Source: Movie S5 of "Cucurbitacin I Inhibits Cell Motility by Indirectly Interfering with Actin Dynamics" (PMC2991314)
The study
The authors apply cucurbitacin I, a plant triterpenoid, to mammalian cells and to Dictyostelium amoebae, and test whether and how it acts on cell movement and on the actin cytoskeleton, in living cells and with purified actin.

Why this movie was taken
It follows single cells rather than a wounded cell sheet. MDCK (dog kidney epithelial) cells stably expressing mCherry fused to human β-actin were seeded at low density on a laminin-coated dish and kept at 37°C. Left panel: differential interference contrast (DIC). Right panel: epifluorescence of mCherry-actin, shown in grey; brighter means more labelled actin, and the label by itself does not separate monomer from filament. The compound is at 200 nM; the movie begins just after it was added, so no untreated period is shown. One frame per minute; the printed clock reads hours:minutes, from 00:00 to 05:11. No scale is given.

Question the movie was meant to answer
Do the cell's shape, its movement and the distribution of its actin change during about 5 h in the compound, and if so how, when and where?

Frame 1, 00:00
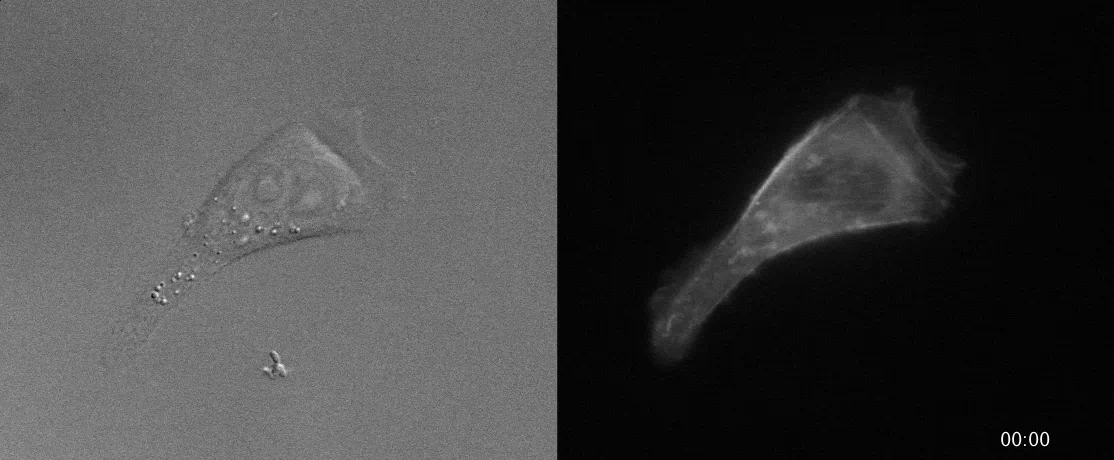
This lone MDCK cell, with no neighbours to hold it, grips laminin through integrins and is shaped by its own actin. In such cells, actin polymerising against the membrane, largely through Arp2/3, normally pushes out a thin lamellipodium. Myosin II pulls on actin bundles anchored at adhesions and draws up the rear, while cofilin and other factors return filaments to monomer for reuse. The experiment asks whether cucurbitacin I upsets this cycle, which should show as changed protrusion, retraction or actin distribution.

At the start the cell is spread and elongated. A broad, thin, ruffled margin with fine actin ribs fans out at one end, and the other end narrows into a long process with a faint, flat tip. That suggests a front and a tail, though one frame cannot prove direction. Actin bundles line both long sides, one gently concave, as expected of cables under tension between adhesions, and another bundle crosses behind the broad margin. The cell probably has two nuclei side by side: DIC shows two rounded compartments, each around a nucleolus-like body, within one zone that excludes much of the mCherry-actin. Granules and vesicles sit between the nuclei and the narrow process. The diffuse signal probably includes much monomer, but cell thickness adds to it. I see no actin clumps clearly attributable to the compound yet; this is the nearest thing to a baseline.

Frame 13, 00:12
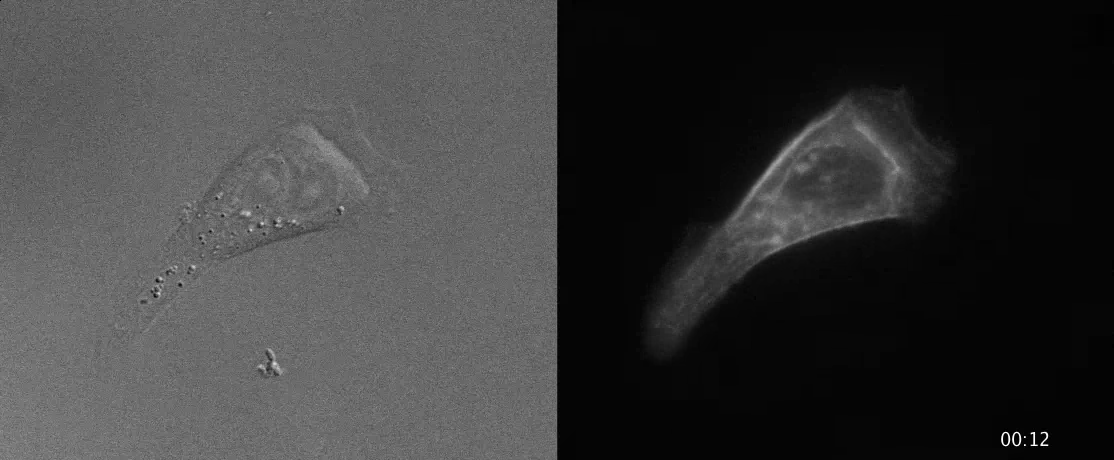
The cell is redistributing or compacting actin at the boundary between its thick body and thin front, while most of its outline stays in place. The transverse bundle behind the broad margin strengthens gradually from about 00:04 and by 00:12 is a thick, slightly bent band, matched by a steep ridge in DIC. The margin beyond dims and its ribs soften without advancing, and the tail end stays put. One explanation is that myosin II gathers filaments into this arc while new assembly at the edge weakens, as would happen if cucurbitacin I disturbed actin turnover. However, the tail tip and the fine streaks beneath the nuclei also blur as the actin-poor nuclear zone sharpens, so an upward focus drift probably contributes.

Protrusion has not stopped everywhere. A thin actin sheet along the tail's flank widens and creeps toward the body, with a ruffle on its rim around 00:06, and by 00:12 it has gained roughly a third of a nuclear width of new ground at its body end. Some actin assembly at the membrane therefore still works ten minutes into the compound. Granules keep shifting, and one reaches the front corner within two minutes, probably along microtubules. I still see no distinct actin clumps attributable to the compound.

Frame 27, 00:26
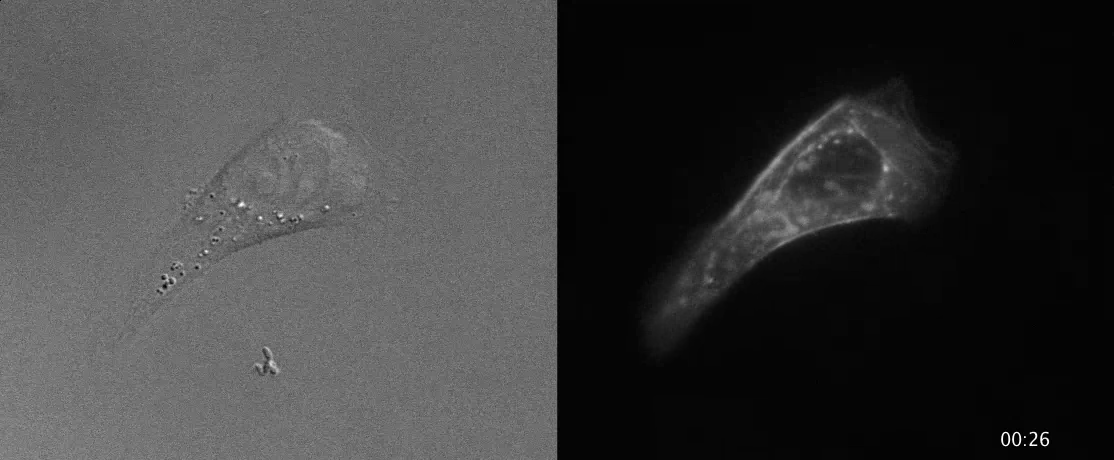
The cell is now collecting actin into discrete foci while its outline barely moves. From about 00:19 to 00:21, small mCherry-actin spots appear along the flank side of the nuclear zone. By 00:26 they form a row of bright dots, with another at the front edge of that zone and a few in the tail. Over the same minutes the transverse arc narrows to a finer line but still stands about twice as far above its surroundings as at 00:00, so most of its filaments have probably stayed together. The ridge over it in DIC is roughly a third lower than at 00:12, so the front of the thick body is flattening.

These spots are the first candidate for a drug effect: in other cells, cucurbitacins cause actin to condense into granular aggregates [PMC5452965]. Actin-coated vesicles could look similar, and a focus shift probably sharpens the spots, because the streaks across the nuclear zone fade as they appear. The front margin keeps faint ribs but gains no ground, and the side bundles persist, so adhesion and some tension remain.

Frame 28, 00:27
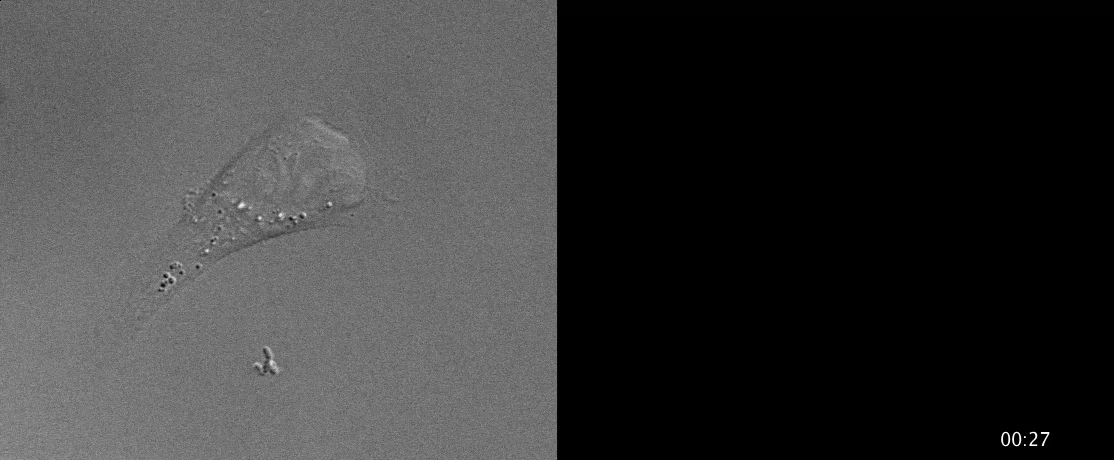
The cell keeps its shape and grip on laminin through this minute. In DIC the tail, concave flank, nuclear region and most granules stay in place, with only small granule shifts. The mCherry-actin image is blank in this frame, a missed exposure rather than loss of actin: a cell that lost its filaments would still glow with labelled monomer, and its taut outline would probably not survive unchanged. Nothing can therefore be said here about whether the foci beside the nuclei persist.

The rim at the front of the thick body is as low as it was a minute earlier, so the flattening I described at 00:26 neither reverses nor jumps. Gradual flattening fits a slow release of tension or loss of support behind the front better than a sudden rupture. The thin margin beyond the rim is barely resolved, so I cannot judge protrusion, and there is no clear new drug response.

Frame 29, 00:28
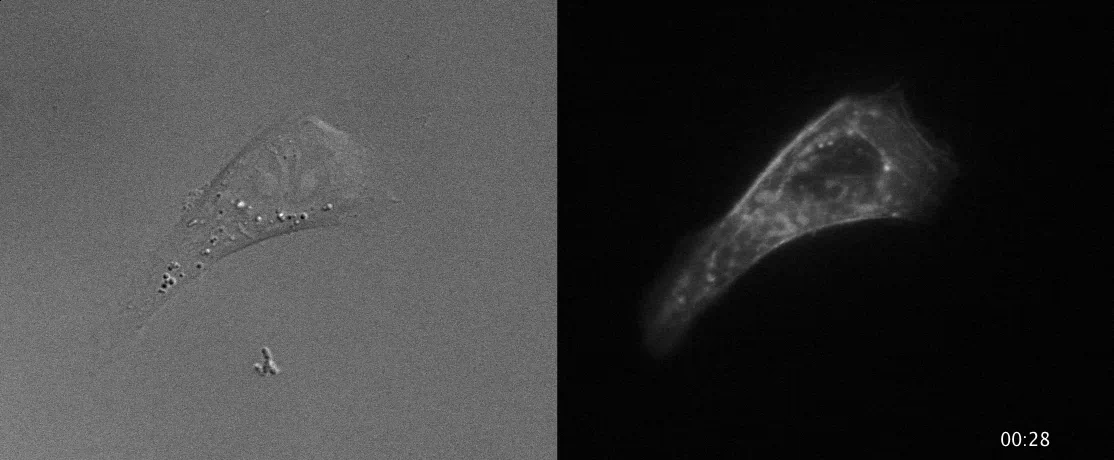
The cell has kept its actin architecture, with no visible rearrangement since 00:26. The mCherry-actin signal returns with both long-side bundles, the thin arc at the front edge of the nuclear zone and faint ribs in the front margin, confirming that 00:27 was a missed exposure.

The foci also persist: the row along the flank side of the nuclei, the bright one on the arc and several in the tail. Lasting at least two minutes favours stable actin clusters or actin-associated vesicles over passing flicker, but does not tie them to cucurbitacin I. Between the nuclei and tail, actin looks mottled around dark gaps, probably where organelles and vesicles exclude it.

The DIC rim at the front of the body stays low, so the flattening there is holding. The margin has not clearly advanced, and the taut sides suggest that adhesion and contractility still hold.

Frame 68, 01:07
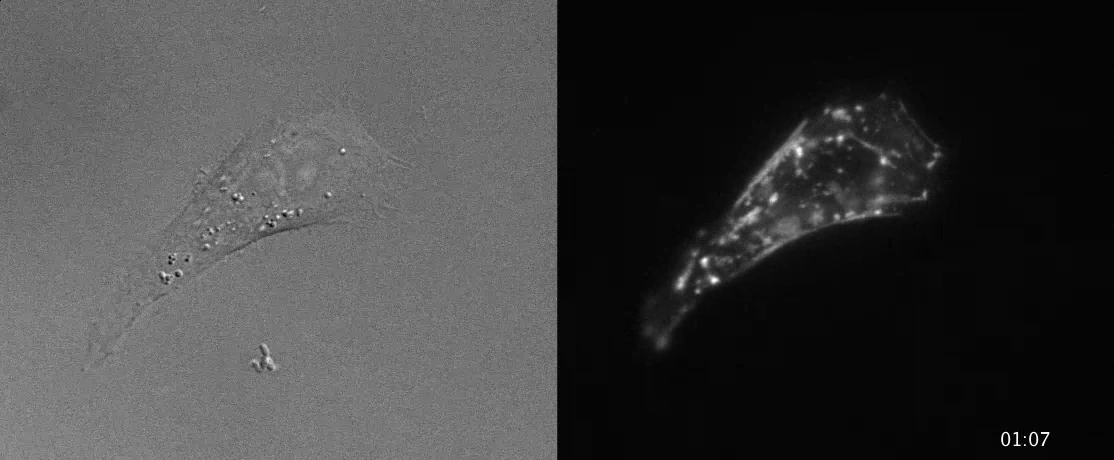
The cell is moving its actin from a spread network into compact clumps, while its overall shape and grip on laminin largely hold. Foci multiply along the flank and in the tail by 00:41, become large, bright clumps by 00:48 to 00:54, and then also dot the nuclear region and front. Bright structures held roughly a sixth of the label at 00:30 and hold nearly a third now. Many keep their relative places for 20 minutes or more, which favours actin aggregates over moving vesicles. This steady growth cannot be explained by focus alone.

The diffuse mCherry-actin signal drops by about a fifth while the total falls by less than a tenth, so most of that drop is transfer into clumps rather than bleaching. The rim at the front of the thick body is gone in DIC by about 00:50, as the body flattens into the margin. The margin loses most of its haze and its edge barely moves, held between bright corner spots with fine spikes in DIC, probably retraction fibres. The sheet on the tail's flank also draws in. Lamellipodial assembly has therefore probably failed.

Side bundles and the nuclear arc survive, arguing against wholesale filament loss. Perhaps turnover is blocked and myosin gathers stable filaments into clumps, but cytochalasin B also turns actin structures into patches in other cells [PMC4847871], and without an untreated control the cause remains unproven.

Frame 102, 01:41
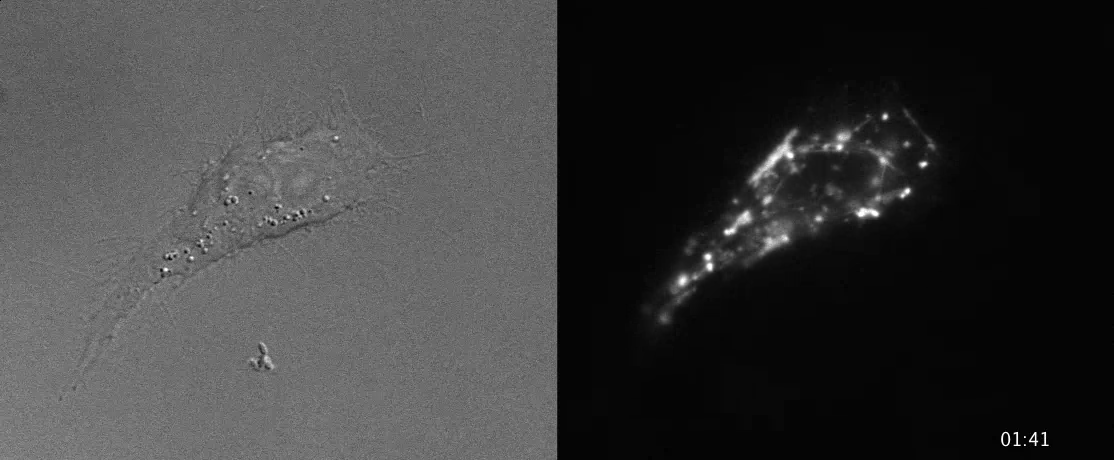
The cell's actin cables are now failing and condensing into dense remnants. Between 01:13 and 01:18 the long concave-side bundle breaks into a bright clump beside the nuclei and a piece nearer the tail, while the opposite bundle shortens into a thick, blunt bar. Both remnants then largely hold their places through 01:41. A break within minutes, followed by stasis, suggests that myosin tension tore cables the cell could not repair, perhaps because actin turnover is disturbed. Local severing or adhesion loss could look similar. The side bundles I called surviving at 01:07 therefore did not last.

From about 01:30 the two ends also give way: the focus at the concave-side front corner and the bright actin at the tail end both draw toward the body by about a quarter of a nuclear width or more by 01:41. Anchors at both ends are probably yielding to tension still carried by the network.

Thin threads multiply in DIC around the tail, flanks and front. Some are probably retraction fibres, but the tail's thread reaches well beyond where the tail ended at 01:07, by more than half a nuclear width, so some are probably real outgrowths, though focus helps to reveal them. The nuclear arc and front cable persist, so the collapse is selective, and the cell has not migrated.

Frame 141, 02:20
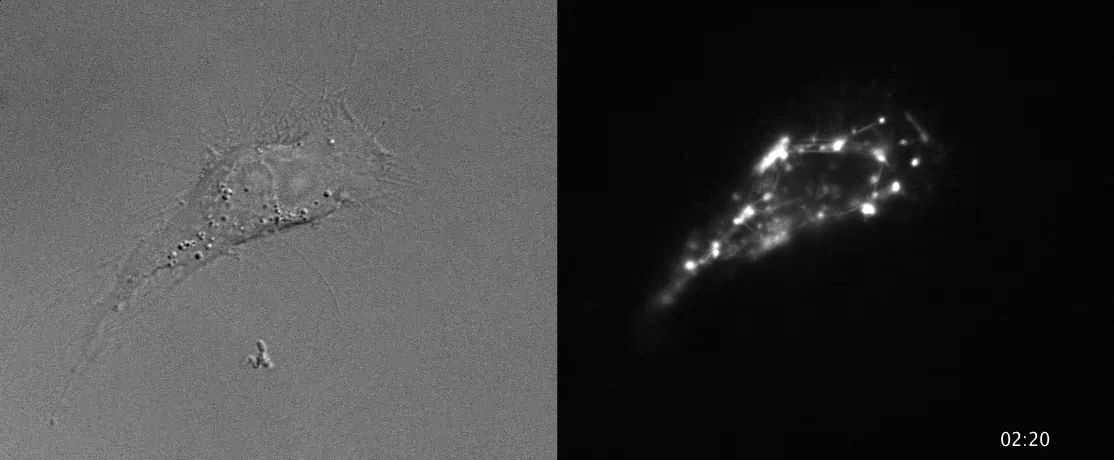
The cell has passed from rapid cable collapse to slow compaction: its actin clumps become rounder, those beside the nuclei stay put, and those in the tail and at the concave-side front corner are drawn toward the body. The elongated clump on the concave flank beside the nuclei and the rod ahead of it shrink to compact bodies, and the opposite bar loses its projecting end. The main tail clumps creep inward by about a third of a nuclear width in 40 minutes. Thin strands still link several clumps, so myosin tension probably keeps drawing stable filaments together. Loss of filaments from the clump edges is also possible.

The tail itself narrows, mainly from its concave side, while its end stays attached, as would happen if the actin sheet within it collapses toward a core. The front cable shortens and fades, while the nuclear arc survives. In DIC the tail thread reaches slightly farther out, and a long thread appears off the concave flank, over ground the body did not occupy in this movie. That favours some real outgrowth over retraction fibres alone. Little mCherry-actin is visible there, so microtubules may contribute. The body has not migrated.

A curved boundary between the two nuclear compartments is clear in DIC.

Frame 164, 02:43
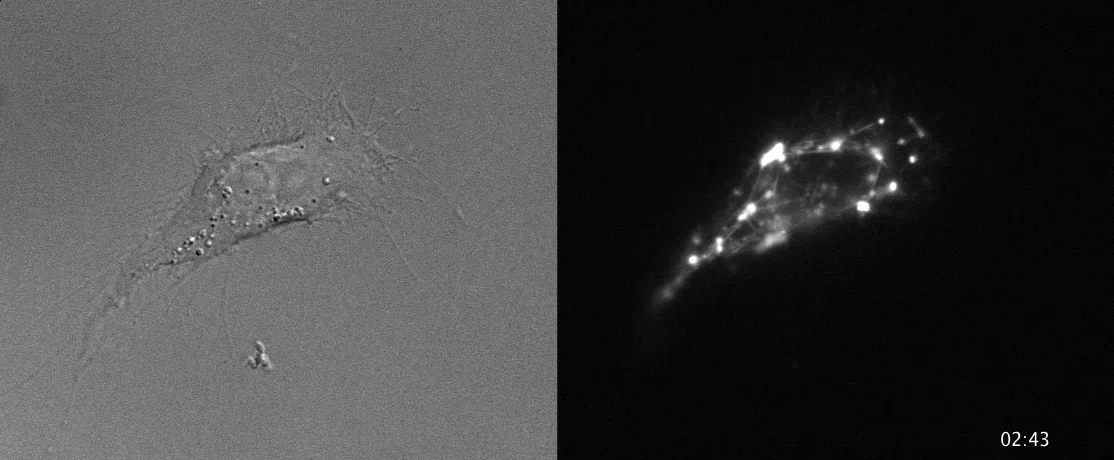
The cell is still slowly drawing its remaining actin together. The front clumps and the main tail clump shift slightly toward each other, while the blunt bar beside the nucleus becomes more compact. Along that flank, two beaded parallel strands between the clumps become nearly a single line. On the concave flank, one focus and the strand joining it to the large clump fade late, around 02:39 to 02:43. Residual myosin tension probably gathers the clumps and strands; filament loss may explain the fading, though focus could contribute. No new large clumps appear, so most actin available for aggregation may already be in them.

At its edge the cell is far from static. The long DIC thread seen off the concave flank at 02:20 is gone from that place, while others appear nearby, and a very long one reaches beyond the front. This turnover supports flexible outgrowths rather than retraction fibres alone, although sweeping through focus also matters. They carry little detectable mCherry-actin, and the body still does not migrate.

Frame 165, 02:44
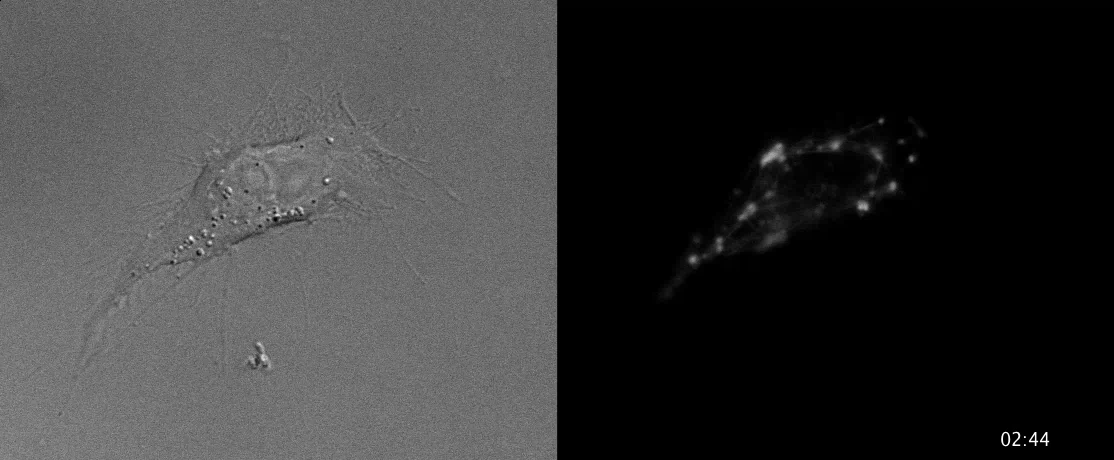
The cell keeps its collapsed actin arrangement through this minute. Every mCherry-actin structure dims at once, yet the clumps beside the nucleus, the front and tail foci, the nuclear arc and the fine strands linking them all stay in place. Disassembly would be expected to remove thin strands before dense clumps, and released monomer would still glow in the cytoplasm, so a change in exposure or display is far more likely than actin loss. Brightness therefore cannot be compared across this step. With less saturation, the large clumps look uneven and lobed, consistent with several smaller aggregates packed together, though that is not proof of fusion.

In DIC the tail and body hold still, but a thread beyond the front lies at a different angle, and the very long one is now seen only as an isolated far segment. Flexible threads sweeping or moving through focus explain this better than growth and loss, which weakens my 02:43 reading of turnover.

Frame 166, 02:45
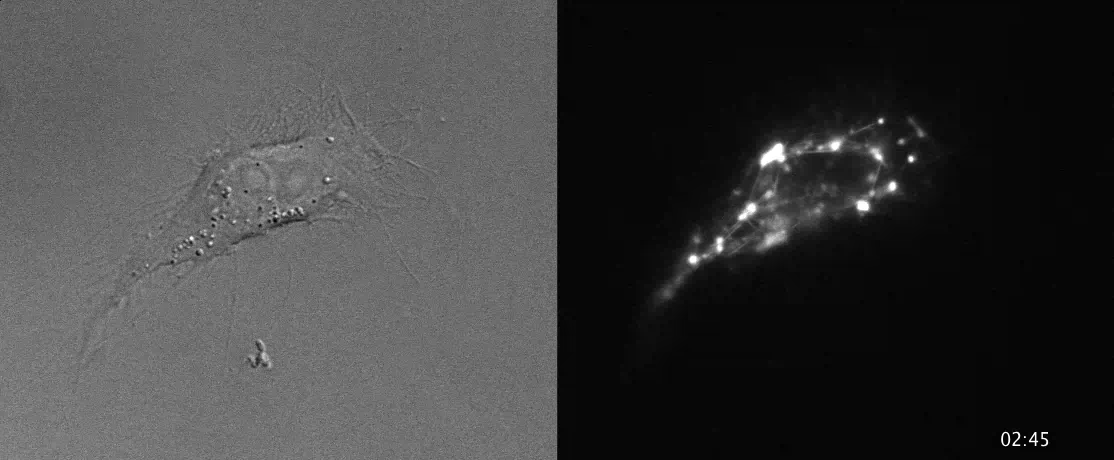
The cell has kept its collapsed actin network, with no convincing rearrangement in this minute. The mCherry-actin signal returns everywhere at once, with the same clumps, front and tail foci, nuclear arc and linking strands in the same places. A cell could hardly dismantle and rebuild such an arrangement so exactly, which confirms that the 02:44 dimming was an exposure or display change.

Faint haze also reappears through the body and into the tail, so not all the labelled actin is in clumps, although out-of-focus light contributes and the haze cannot be assigned to monomer. Thin strands still run from the large concave-flank clump toward the tail-side clumps, so that link has not been wholly lost.

In DIC, the far thread segment isolated at 02:44 now looks continuous with a long thread from the front, while its neighbour is harder to trace. This supports flexible threads moving through focus rather than rapid growth and loss. The body still does not migrate.

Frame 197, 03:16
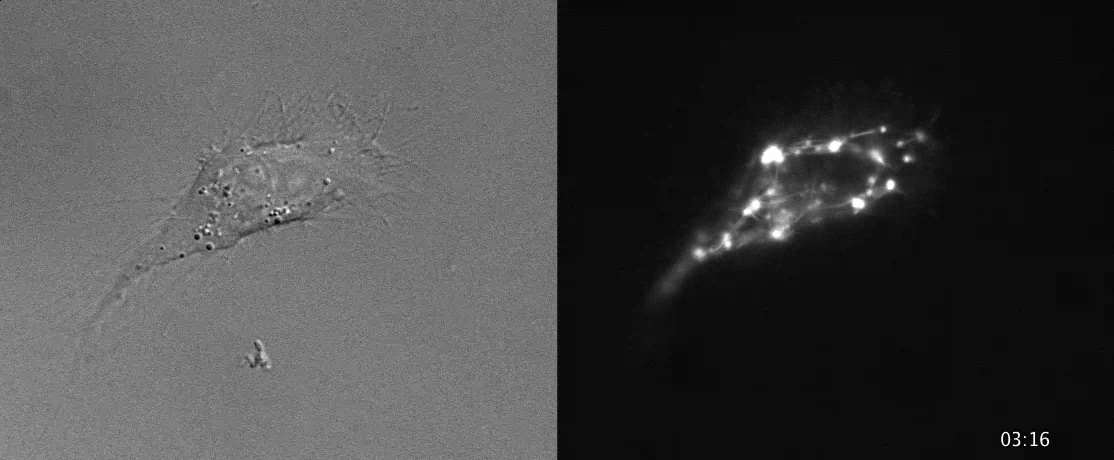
The cell draws its actin in only slowly for about 20 minutes, then tightens faster between roughly 03:06 and 03:16. On the flank opposite the largest clump, toward the tail, a hazy, streaky actin patch condenses into a compact focus. The tail-side clumps, the front clumps on that flank and the tip of the front strand all shift slightly inward, the tail-side clumps about twice as fast as before. The largest clump rounds up more gradually. Myosin II is probably still drawing in persistent filaments, with anchors giving way locally.

In DIC the flank moves in, and granules once in the tail base now lie nearer the nuclei, so the body contracts somewhat too. The granules' altered contrast indicates a focus change, which may sharpen the new focus and hide the long threads, but does not readily explain the sideways shifts. The share of label held in bright structures does not rise, so the cell is repacking actin already gathered rather than recruiting much more. The body contracts without migrating.

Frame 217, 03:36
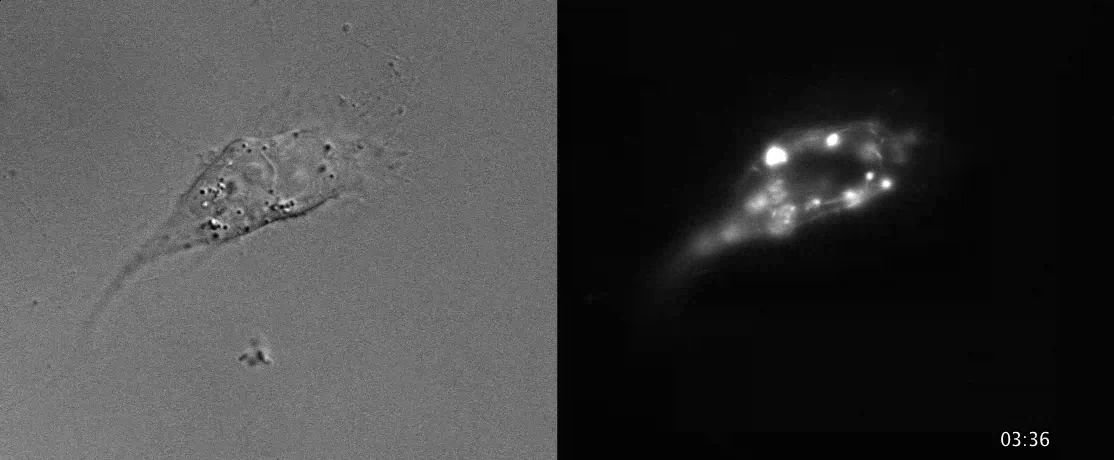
The cell barely changes its actin network for most of this interval, so the tightening seen by 03:16 was a brief episode. Through 03:33 the clumps hold their places, with no clear new ones and only slight rearrangement of the strands. Probably the remaining anchors balance whatever myosin tension persists. A faint mCherry-actin thread also runs beyond the front foci from about 03:26, so at least one outgrowth contains actin.

The abrupt softening by 03:36 is not filament loss: debris on the dish blurs at the same time, so focus has moved, probably upward. The largest clump and its front neighbour stay bright and compact, suggesting that they extend high into the cell, while the blurred tail foci and linking strands probably lie nearer the laminin. Some actin remains mottled beside the granules.

In DIC the curved boundary between the two nuclear compartments is sharper at this height, as expected of two nuclei pressed together. The body still does not migrate.

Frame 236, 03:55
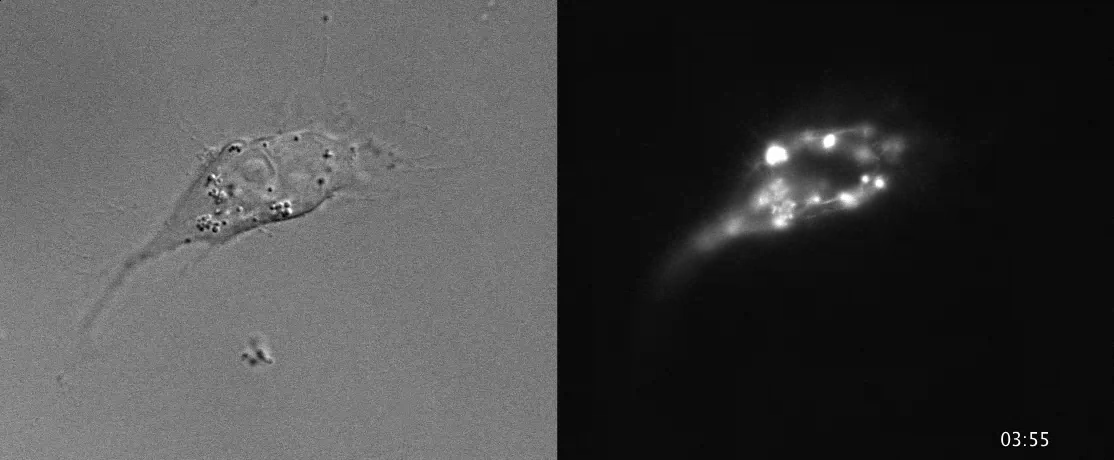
The cell holds its collapsed actin network almost unchanged, so the pause after the 03:06 to 03:16 tightening has lasted. The clumps around the nucleus, and the strand running from the front clump to the front edge, keep their places. The outermost foci on the opposite flank shift slightly inward, mostly by 03:39 as focus changes, so I would not call this contraction.

The tail foci and flank strand sharpen by 03:39 to 03:42, then soften together, confirming that the blur at 03:36 was not filament loss. The mottled tail-base actin persists as a lacy cluster close to the granules, probably small aggregates packed around organelles. In front of the nucleus, one hazy patch briefly resolves into several foci, so aggregates there are small and separate.

In DIC, threads around the front and tail keep changing visibility and angle, so the periphery remains flexible. The body neither spreads nor migrates; its tail still holds, implying that some adhesion survives.

